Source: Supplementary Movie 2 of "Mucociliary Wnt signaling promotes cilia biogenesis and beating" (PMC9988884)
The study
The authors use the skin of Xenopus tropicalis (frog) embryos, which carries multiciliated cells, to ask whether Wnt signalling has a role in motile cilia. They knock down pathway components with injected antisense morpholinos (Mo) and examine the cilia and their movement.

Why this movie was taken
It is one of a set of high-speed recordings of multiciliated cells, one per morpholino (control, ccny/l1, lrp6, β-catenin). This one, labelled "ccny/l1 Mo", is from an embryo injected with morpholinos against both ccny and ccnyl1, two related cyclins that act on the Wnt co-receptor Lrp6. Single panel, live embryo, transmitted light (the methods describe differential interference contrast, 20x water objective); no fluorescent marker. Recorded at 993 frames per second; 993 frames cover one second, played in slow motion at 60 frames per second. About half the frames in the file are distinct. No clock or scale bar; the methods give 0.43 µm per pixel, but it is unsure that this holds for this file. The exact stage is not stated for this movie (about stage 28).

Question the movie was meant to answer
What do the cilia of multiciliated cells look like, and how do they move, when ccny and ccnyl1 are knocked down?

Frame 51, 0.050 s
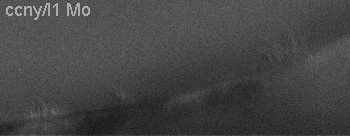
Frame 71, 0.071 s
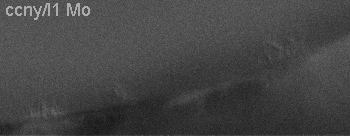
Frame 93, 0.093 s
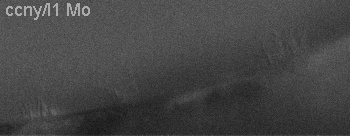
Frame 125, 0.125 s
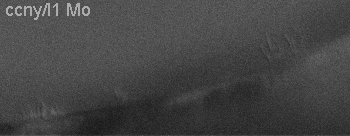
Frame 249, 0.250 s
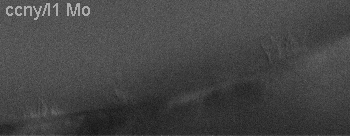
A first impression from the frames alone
A motile cilium stalls in one lean for about 200 ms and then bends again. Seen: the near-side shaft keeps nearly the same lean toward the middle cell from about 0.075 to 0.29 s, apart from a brief jostle, then bends low within about 20 ms. A second hold lasts from about 0.515 to 0.562 s. The control movie repeats a wave every 52 to 62 ms, so the first hold skips three to four beats. Known: regular beating needs dynein activity to switch between opposite sides of the axoneme. Inference: a long hold with a normal-looking fast bend points to delayed switching (radial spokes, central pair, dynein regulators) rather than generally weak motors. Intermittent arrest is a more specific defect than slow or absent beating.

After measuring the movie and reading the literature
Ccny/l1-depleted cilia beat in fits and starts
In one skin cell of one frog embryo depleted of two Wnt-pathway cyclins, three cilium positions show still periods of about 140 to over 300 milliseconds between quick swings, while tufts in the two control movies beat continuously about 15-19 times a second.

Two tests are missing and limit everything below: no cilium was labelled and traced, and only one ccny/l1 embryo was filmed at high speed.

The reader saw a cilium lean towards its neighbour cell and stay there for about 200 ms. The hold is there. Followed as an angle around its base, the shaft sits near 120 degrees at 0.075-0.121 and 0.135-0.298 s, varying by 2-3 degrees, and the same position is filled again at 0.514-0.564 s. Drift, repeated frames and static background do not explain it. In the short gap a second, bent cilium sweeps in and touches the held one, and the two then stand side by side. The shaft tilts with the visitor, so some of its movement is probably passive.

The release is less clear. Another strand arrives at 0.285-0.292 s, and which of the two makes the bend that follows cannot be told. That the same cilium stalls and then bends is therefore inferred.

Of three positions examined in this tuft, all three show a still period of about 140 ms or more, four in total, the longest at least 0.34 s. One, on the right, may be used by more than one shaft. Seven of nine measured swings ran at 1,590-3,340 degrees per second.

Both control movies beat continuously, at about 15-19 Hz, and lose signal memory within 10-20 ms. Adding the measured shaft to Co Mo raised the score in 10 of 10 trials. That score is not specific alone: beta-catenin and upper lrp6 tufts come close, from a basal band and a tissue edge. Sensitivity was not tested in the buffer or WNT3A+DKK1 movies.

Swings between arrests argue against uniformly slow beating. They do not show delayed dynein switching, or a fault in spokes or central pair. Normal swing speed is unsupported; an unmatched measure gave slower streaks than controls. These embryos have fewer, shorter, less erect cilia, which may disturb beating in many ways. A sick cell is possible, and some control cells are slow.

The paper reports strongly reduced beating, citing this movie, but plots gliding and morphology. Fig. 2, Fig. 3 and Supplementary Figs 3-5 were not opened as images. The nearest opened paper, on Spag6, combines sparse cilia with slow, unsynchronised beating. What remains new is resolved pauses in one ccny/l1 tuft: a known kind of irregular beating in a new context, cause untested.

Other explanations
1. Different cilia in one place in turn: ~10% within the near-side hold (visitor and held shaft seen together); ~35-40% for the bend at 0.30 s, for the link to the second hold, and for the right-side position.
2. Passive shaft moved by neighbours: the tilt to ~128 deg at 0.135 s and return by 0.19 s coincide with the visitor's arrival and departure, so part of the motion is likely passive. As the full account ~25%; I did not check frame by frame whether a neighbour pushes the right-side shaft.
3. Short, sparse or badly erected cilia, i.e. a consequence of the ciliogenesis defect: ~45% as upstream cause. The paper reports fewer, shorter, less polarised and less erect cilia.
4. Strokes out of plane: ~10%; would not keep a sharp shaft at one angle for 160 ms.
5. Sick cell, coverslip compression, low ATP or delay: ~20-25%; one embryo. Control embryos glide at St. 25, which speaks against delay only at embryo level.
6. Normal variability: control-buffer cells in Fig. 4f span roughly 2-19 Hz, so slow cells occur without knockdown; not excluded by the two control movies opened.
7. Dense tufts mask pauses: countered for Co Mo, weaker for beta-catenin Mo, not tested for Co buffer or WNT3A+DKK1. The injection adds a static shaft and leaves the underlying beating unchanged.
These overlap and do not sum to 100%.

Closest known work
Nearest opened: PMC4204823 (passages): Spag6 (central apparatus) null mice have lower beat frequency, unsynchronised beating, fewer and disorganised cilia. Same: combined ciliogenesis and beat defect. Different: other gene and species; no single-cilium holds in the passages read.
PMC9988884 (source, opened): same movie, reduced beating, short sparse cilia; no dwell times.
PMC7987202 (opened, passages): Tetrahymena Ccdc113/Ccdc96 loss: lower frequency and amplitude (including Drc3 loss for amplitude), delayed curvature shift in the recovery stroke; a timing defect, no stop-and-go in passages read.
PMC12755065 (opened, passages): Xenopus Lrrc56 loss removes distal outer dynein arms; same cell type, no pauses in passages read.
PMC5589754, PMC6249098 (search abstracts only): uncoordinated monocilia after calaxin knockdown; dynein switching hypothesis.
Left as new: resolved pauses of 140 to >300 ms in a ccny/l1 morphant tuft. No such report in the searches, which cover only titles and abstracts of open papers.

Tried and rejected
Splicing, drift and static background: rejected. Replacement of the held shaft at the 0.13 s jostle: rejected. Holds in the lower lrp6 tuft: not found; ~32 Hz spectral peak, 201 ms offset 1.9. Upper lrp6 tuft: set aside, maximum on a moving tissue edge with debris nearby. Structure-tensor speed: not a matched comparison, and it went against normal-speed swings. Left ccny tuft: nearly motionless. Middle ccny tuft: long correlation, a steady ridge with brief excursions, but shafts not separated, so not counted.

